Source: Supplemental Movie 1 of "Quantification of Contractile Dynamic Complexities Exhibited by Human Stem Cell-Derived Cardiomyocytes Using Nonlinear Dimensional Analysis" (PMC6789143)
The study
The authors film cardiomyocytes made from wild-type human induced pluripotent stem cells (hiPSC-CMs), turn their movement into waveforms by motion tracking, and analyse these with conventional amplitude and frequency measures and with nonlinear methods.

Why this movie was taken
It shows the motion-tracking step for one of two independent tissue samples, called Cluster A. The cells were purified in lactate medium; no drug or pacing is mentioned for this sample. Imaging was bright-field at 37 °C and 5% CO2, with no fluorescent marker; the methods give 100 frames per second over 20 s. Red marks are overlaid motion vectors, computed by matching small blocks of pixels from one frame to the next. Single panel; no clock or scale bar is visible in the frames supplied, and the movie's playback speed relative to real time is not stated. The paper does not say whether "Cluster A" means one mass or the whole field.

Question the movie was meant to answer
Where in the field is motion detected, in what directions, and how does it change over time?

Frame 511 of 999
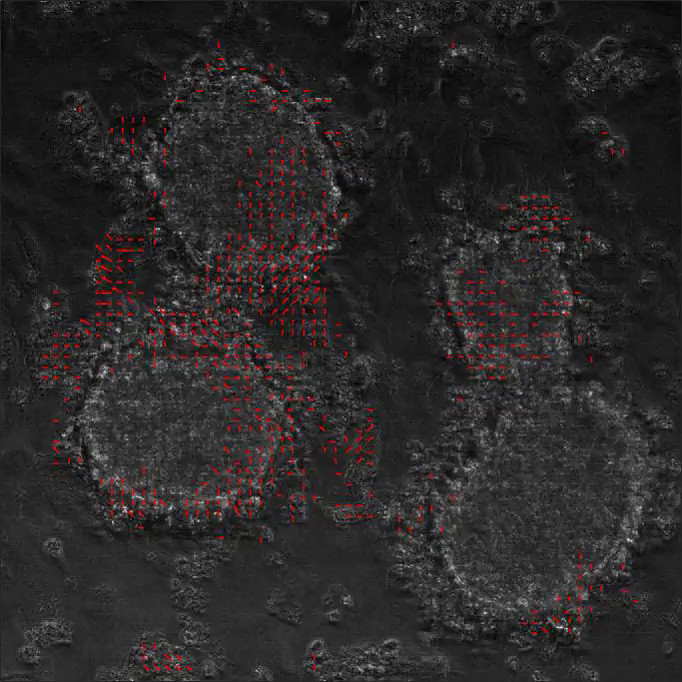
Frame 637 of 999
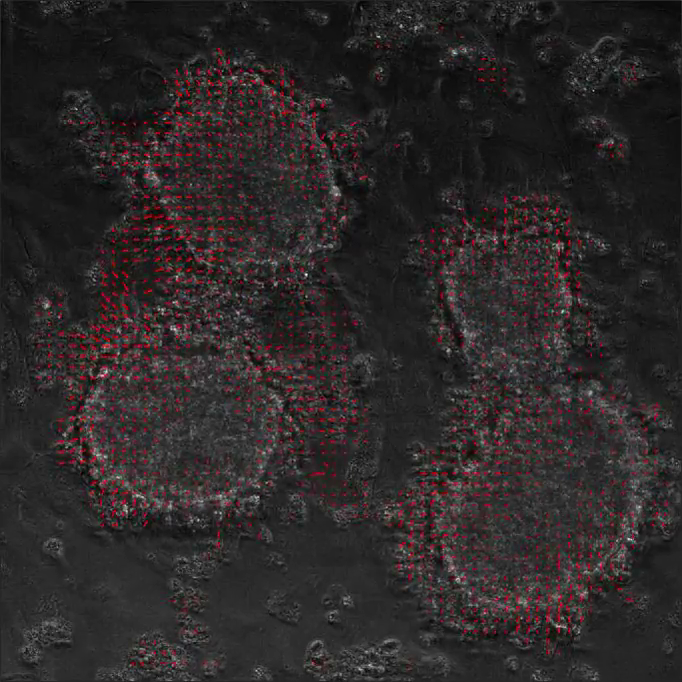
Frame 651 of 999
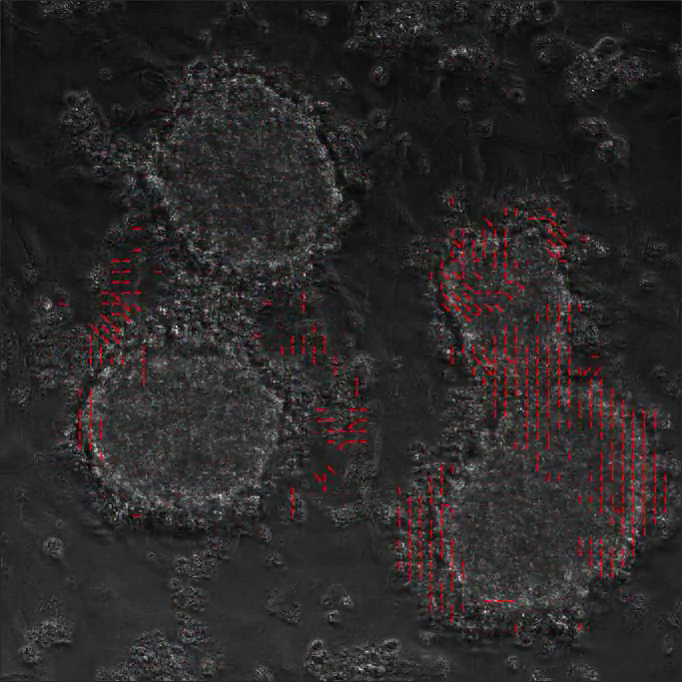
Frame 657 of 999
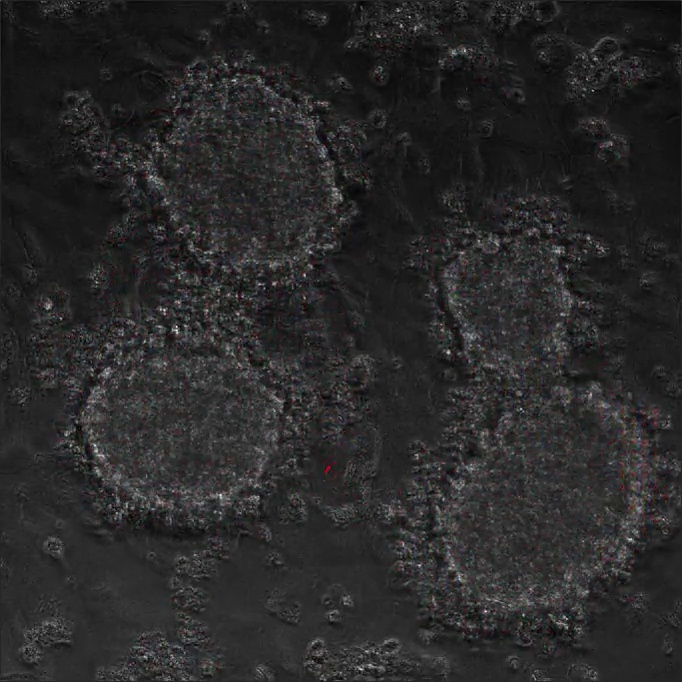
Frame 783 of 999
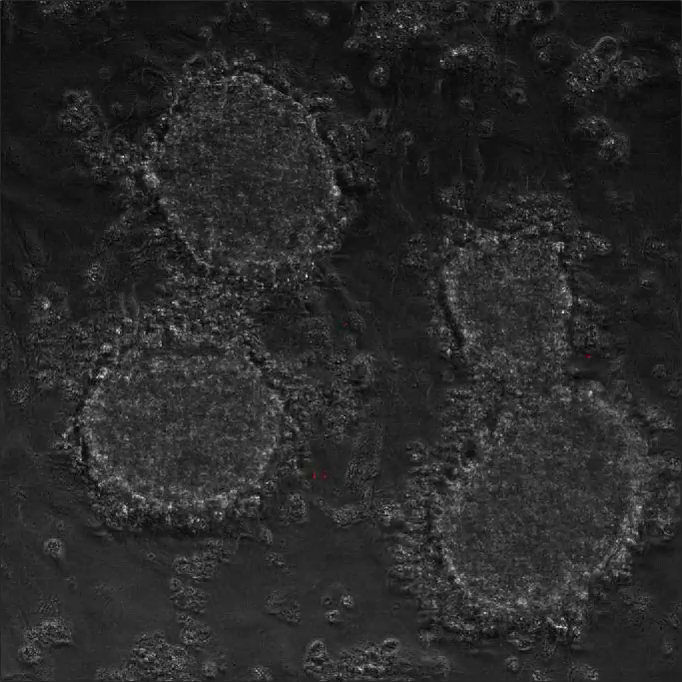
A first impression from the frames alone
The bridge reverses direction in the middle of a single contraction as the pair's balance point moves. Seen: early in shortening the bridge and larger mass shift toward the smaller mass; near frame 637 the bridge is almost still. By frame 651 it is pulled toward the larger mass with long axial vectors. The notes record the same reversal in other beats. Established: the stationary point between two contracting masses depends on their relative tension and stiffness. Inference: the smaller mass develops tension or yields earlier and the larger mass sustains force later, so there is a mechanical tug of war within one beat. A summed motion waveform would hide this reversal or show it as an extra inflection.

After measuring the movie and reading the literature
Neck between beating heart-cell clumps reverses mid-beat
In all five complete beats of one joined pair of human heart-cell clumps, the neck between them first shifts about a third of a micrometre towards the smaller clump, then about a micrometre the other way, as the pair's still point moves into the larger clump.

What could not be tested comes first: there is no vector-free recording and no calcium, voltage or force record. The motion below is seen; its cause is inferred. The main counts are five beats of one pair.

The two joined masses on the right beat together, but not uniformly. I followed the tissue texture, with red arrows masked out, against a resting image. In 5 of 5 complete beats the neck first moves towards the smaller mass by 0.35-0.50 px (about 0.3-0.4 um), turns, and travels the other way to +1.2-1.3 px (about 1.1 um). In relaxation it overshoots to -0.34 to -0.49 px. Resting noise is about 0.02 px. Imposed shifts tracked through the real arrow masks came back close to true, the first movement is visible in mostly arrow-free frames in 4 of 5 beats, and distant edge patches hardly move at onset.

The long arrows at frames 651-653 do not mark the strongest pull: they lengthen while the neck slows, apparently because lengths are rescaled per frame. Frame 637 is the turning point; most of the reversal is over by 651.

The balance point moves. At onset no still point lies within the pair; at 60 ms there are two, and by 120 ms one, in the large mass (5 of 5 each). Meanwhile the bridge lengthens by about 1% and is later shortened (5 of 5). The upper small mass shortens 18-33 ms before the large mass as a whole, but only 12-18 ms before its lower half, less than one frame step, with one tie at a fixed threshold. So "small mass early, large mass later" is supported as kinematics, weakly in timing. The initial one-way movement of the whole pair means that the dish or surrounding sheet also carries load. Tilt out of plane remains possible.

The reversal repeats at both tracked junctions of Movie 2, 4 of 4 beats. The early neck stretch does not clearly repeat there, and Movie 1's left pair shows only a small early shift and no late reversal. Stretch is therefore claimed for this one pair only.

The paper does not describe this: Figure 1 gives an unsigned speed trace and a magnitude map, and Movies 3 and 4 are phase plots. The behaviour is of a known kind. PMC9299844 reports multiphasic contraction in attached hiPSC-cardiomyocyte sheets, modelled as stronger cells shortening while neighbours are stretched. What is left as new is its occurrence between two joined masses, with a still point that relocates every beat. It is real but modest.

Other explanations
1. Overlay or tracking artefact (<3%). For: arrows cover much of the bridge and are autoscaled. Against: masked tracking, shift control, low-arrow early frames, five near-identical beats.
2. Stage or whole-frame shift (<3%). Against: edge patches nearly still at t=0; the left pair converges on its own centres.
3. Whole-pair translation by surrounding sheet or substrate (about 45% as a contributor, about 15% as the main cause). For: all strips move the same way at t=0, nearby debris moves too, Fig. 1b shows tissue between the pairs, and Movie 2 reverses with little junction stretch. Against as sole cause here: the bridge lengthens in 5 of 5 beats.
4. Conduction delay along the pair (about 25% as a contributor). For: the small-mass lead. Against: at 0.19-0.23 m/s quoted for paced hiPSC-CM sheets (PMC7511828) about 0.3 mm takes about 2 ms, yet the still point settles only by about 120-200 ms. A slow bridge could change this; no voltage record.
5. Out-of-plane tilt or rotation (about 20% contribution). For: correlation falls to 0.84-0.9, motion loops in 2D. Cannot be excluded in one bright-field plane.

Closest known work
Nearest: PMC9299844 (opened at keyword passages): multiphasic local contraction of hiPSC-CM monolayers on rigid surfaces despite identical action potentials; absent in detached sheets, single cells or on hydrogel; its model has stronger cells shortening while weaker neighbours are stretched, then redistribution. Same: push and pull within one beat in an attached culture. Differs, and all that is left as new: the scale of two joined 3D masses, and a still point that relocates from small to large mass in each beat of one pair.
PMC7511828 (opened): hiPSC-CM sheet motion vectors; contraction starts at several sites out of step with electrical order; suggests a passively stretched centre. Monolayer, no neck.
PMC10716988 (opened): early shortening with rebound stretch in dyssynchronous ventricles; two-compartment model. Same mechanical class, whole organ.
PMC5929561 (opened): fused cardiac spheroids, near-seamless electrical propagation; no neck mechanics in the passages read.
PMC13574337 (abstract opening only): heterogeneous sarcomere dynamics.

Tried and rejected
Arrow length as speed: rejected, arrows are longest when the bridge is slow. First tracking script ran out of memory, redone on a crop; its box labelled bg lay near the small mass and is not a control. Nearby debris as a static control: rejected, it moves; far edges used, though other edge patches (lower right, right) do move with tissue or sheet. A flat 20 ms lead of the small mass: narrowed, as it is 12-18 ms against the lower large mass and a tie in beat 1 at a fixed threshold. Generality of the neck stretch: tested and not supported in Movie 2. Movie 1's left pair gives a sustained axial lengthening between upper mass and neck (about 1.4 px at 200 ms between y 260 and 350), a different pattern. Series (duplex) muscle search gave nothing relevant. Electrical lag not measurable.

